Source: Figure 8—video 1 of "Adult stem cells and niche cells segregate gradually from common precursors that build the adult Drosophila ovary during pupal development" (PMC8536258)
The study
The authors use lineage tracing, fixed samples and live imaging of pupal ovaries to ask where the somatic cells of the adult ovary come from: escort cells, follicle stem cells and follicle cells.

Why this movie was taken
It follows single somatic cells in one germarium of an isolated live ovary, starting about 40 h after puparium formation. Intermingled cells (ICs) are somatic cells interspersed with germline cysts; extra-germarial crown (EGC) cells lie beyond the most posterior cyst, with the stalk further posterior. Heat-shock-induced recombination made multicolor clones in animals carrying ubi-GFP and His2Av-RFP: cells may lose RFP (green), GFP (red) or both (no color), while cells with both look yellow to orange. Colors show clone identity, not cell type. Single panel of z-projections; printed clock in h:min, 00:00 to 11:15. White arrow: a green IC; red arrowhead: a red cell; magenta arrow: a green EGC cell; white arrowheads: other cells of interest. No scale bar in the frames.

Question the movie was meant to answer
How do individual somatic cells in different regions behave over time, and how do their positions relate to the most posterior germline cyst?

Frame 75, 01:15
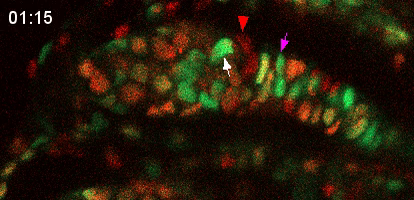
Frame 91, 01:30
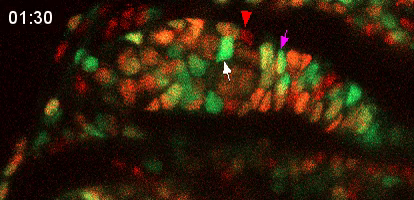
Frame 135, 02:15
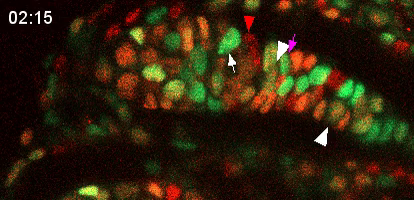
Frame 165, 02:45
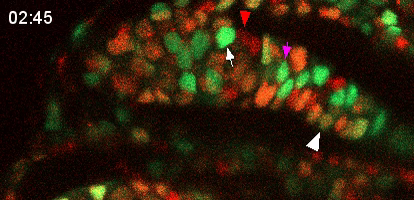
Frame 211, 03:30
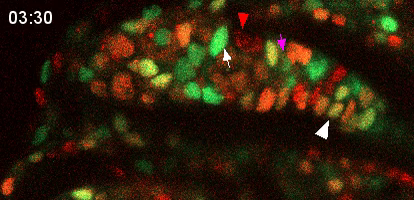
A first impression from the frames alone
Two end-to-end GFP-only EGC cells appear to part toward opposite walls as the column opens. Frames: at 01:15 two GFP-only lobes lie end to end across the column. They stay close until about 03:00. From 04:00 to 05:00 a GFP-only nucleus near the opposite wall lies progressively farther away, and by 05:45-06:45 the separation is roughly double that at 01:15, with other nuclei between them. Inference: two neighbouring, perhaps sister, EGC cells are separated across the tissue as the stack opens around the advancing cyst. This is more specific than general spreading, because it suggests the stack splits through its middle and places neighbours on opposite sides of the cyst. The inner cell dims several times, so its identity is not certain.

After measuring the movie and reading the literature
Two neighbouring ovary cells appear farther apart
In one developing fly ovary unit, one pair of same-coloured neighbouring cells looks about twice as far apart after five hours, mainly because one of them returns to the upper wall; the flattened images cannot prove that the other cell is the same one throughout.

The test that would decide this, following both nuclei through the original z-stack, cannot be run here: the movie contains flattened projections only. Everything below concerns one pair of cells in one germarium.

In the pupal fly ovary, somatic cells of the extra-germarial crown (EGC) form a stack behind the germline. As the last cyst advances, the stack opens and its cells settle on the cyst. The first reader noted two green cells, end to end in the stack, that seemed to part toward opposite walls.

The doubling in the image is real. The movie is 46 stills. Of 23 time points from 01:15 to 06:45, 20 could be measured. The nuclei lie 19.0 +/- 2.8 px apart at 01:15-03:30 and 42.3 +/- 2.5 px at 04:45-06:45, nine points each. The ratio is 2.2, or 2.0 against the four earliest points. A control span across the column grows 1.21-fold; a cruder width, which may include overlying tissue, about 1.4-fold. Widening alone does not account for it.

The direction is wrong. The inner nucleus does not approach the opposite wall: it lies 25 px from the lower edge on average early and 30 px late, with orange nuclei below it. The outer nucleus makes most of the move, and part is a return. It is level with its wall neighbour at 01:15-02:00, 12-18 px deeper at 02:45-03:30, and back from 04:00. The distance also first shrinks, from 23 to 15 px. A split of the stack through its middle is not shown.

Identity is the main weakness. The inner nucleus is undetected at 01:45, 03:45 and 04:30, and small at 04:15-05:30. Most of the increase spans 03:30-04:45. At 06:00 it is full size as other green nuclei appear. The legends say that a companion panel projects only planes with tracked cells, and that the arrowed cell itself 'appears in the z-projections' at 30 min. Changing depth could add to, or create, part of the effect. Similar position before and after favours one cell, without proof. Sister relation and pushing by the cyst are untested.

The paper reports the outer cell moving onto the cyst edge and EGC cells enveloping the cyst. Fig. 8C shows both nuclei but does not label the inner one. Fig. 9-figure supplement 5B follows two green cells along a later cyst. The contrast with four cohesive EGC cells at 36 h is modest, and one pair cannot carry it. Three other movies have no colour clones. A later paper restates the enveloping movement.

I read this as ordinary EGC rearrangement, with an inner cell of uncertain identity.

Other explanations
1) Different inner cell, or different z-planes before and after 03:30-04:45 (about 30%). For: undetected at 03:45 and 04:30, dimming, size change, other green nuclei appearing at 06:00; legends say companion projections (Fig. 8A, and Fig. 8B lists selected planes) include only chosen planes, and that the arrowed cell 'appears in the z-projections' at 30 min. Against: position nearly continuous; the arrow follows the outer cell.
2) Symmetric split of the stack through its middle, neighbours placed on opposite sides of the cyst (about 7%). For: separation (x2.0-2.2) exceeds widening (x1.2-1.4). Against: the inner nucleus ends about 30 px from the lower edge with orange nuclei below it, slightly farther than at the start; the outer cell was already level with wall cells at 01:15.
3) A division in the column wedges them apart (about 3%). For: two compact red bodies about 25 px apart at x=295, 03:45, look like a dividing red cell. Against: one time point, slightly posterior to the pair; insertion of daughters not shown.
4) Drift or display scaling (negligible): distances are measured within each still, and the control span changes much less.

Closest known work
Nearest: PMC8536258 (source, opened): same outer cell, same movement onto the cyst edge, and EGC and stalk cells enveloping the cyst. Left as new: only the measured projected distance to one unmarked neighbour, with uncertain identity.
PMC13291918 (opened, passages): restates that the cyst moves into EGC and basal stalk while those cells move anteriorly along it to form a monolayer; no neighbour tracking in those passages.
PMC13535104 (opened, one passage): clone patches on the posterior of the oldest wave 1.5 follicle, possibly from basal stalk cells; lineage data, no live pair tracking in that passage.
PMC6918751 (abstract seen in search, not opened): stalk formation by intercalation of two cell rows; related rearrangement, opposite direction.
Searches in checks gave no paper that follows EGC neighbours parting around a cyst; they cover titles and abstracts only.

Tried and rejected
Two automatic tracking schemes were discarded: in a check the centroid windows drifted and partly merged, giving 11 px at 03:00 against 18 px; in a check a strict blue mask removed a nucleus near the arrowhead and the script stopped. Both calls, as far as they ran, also show a small early separation. The upper-edge width can include overlying sheath nuclei and was replaced by the orange-nucleus span, which may understate widening. A division of the pair at 02:30 was dropped because both nuclei exist at 01:15. Other movies could not serve as a test.

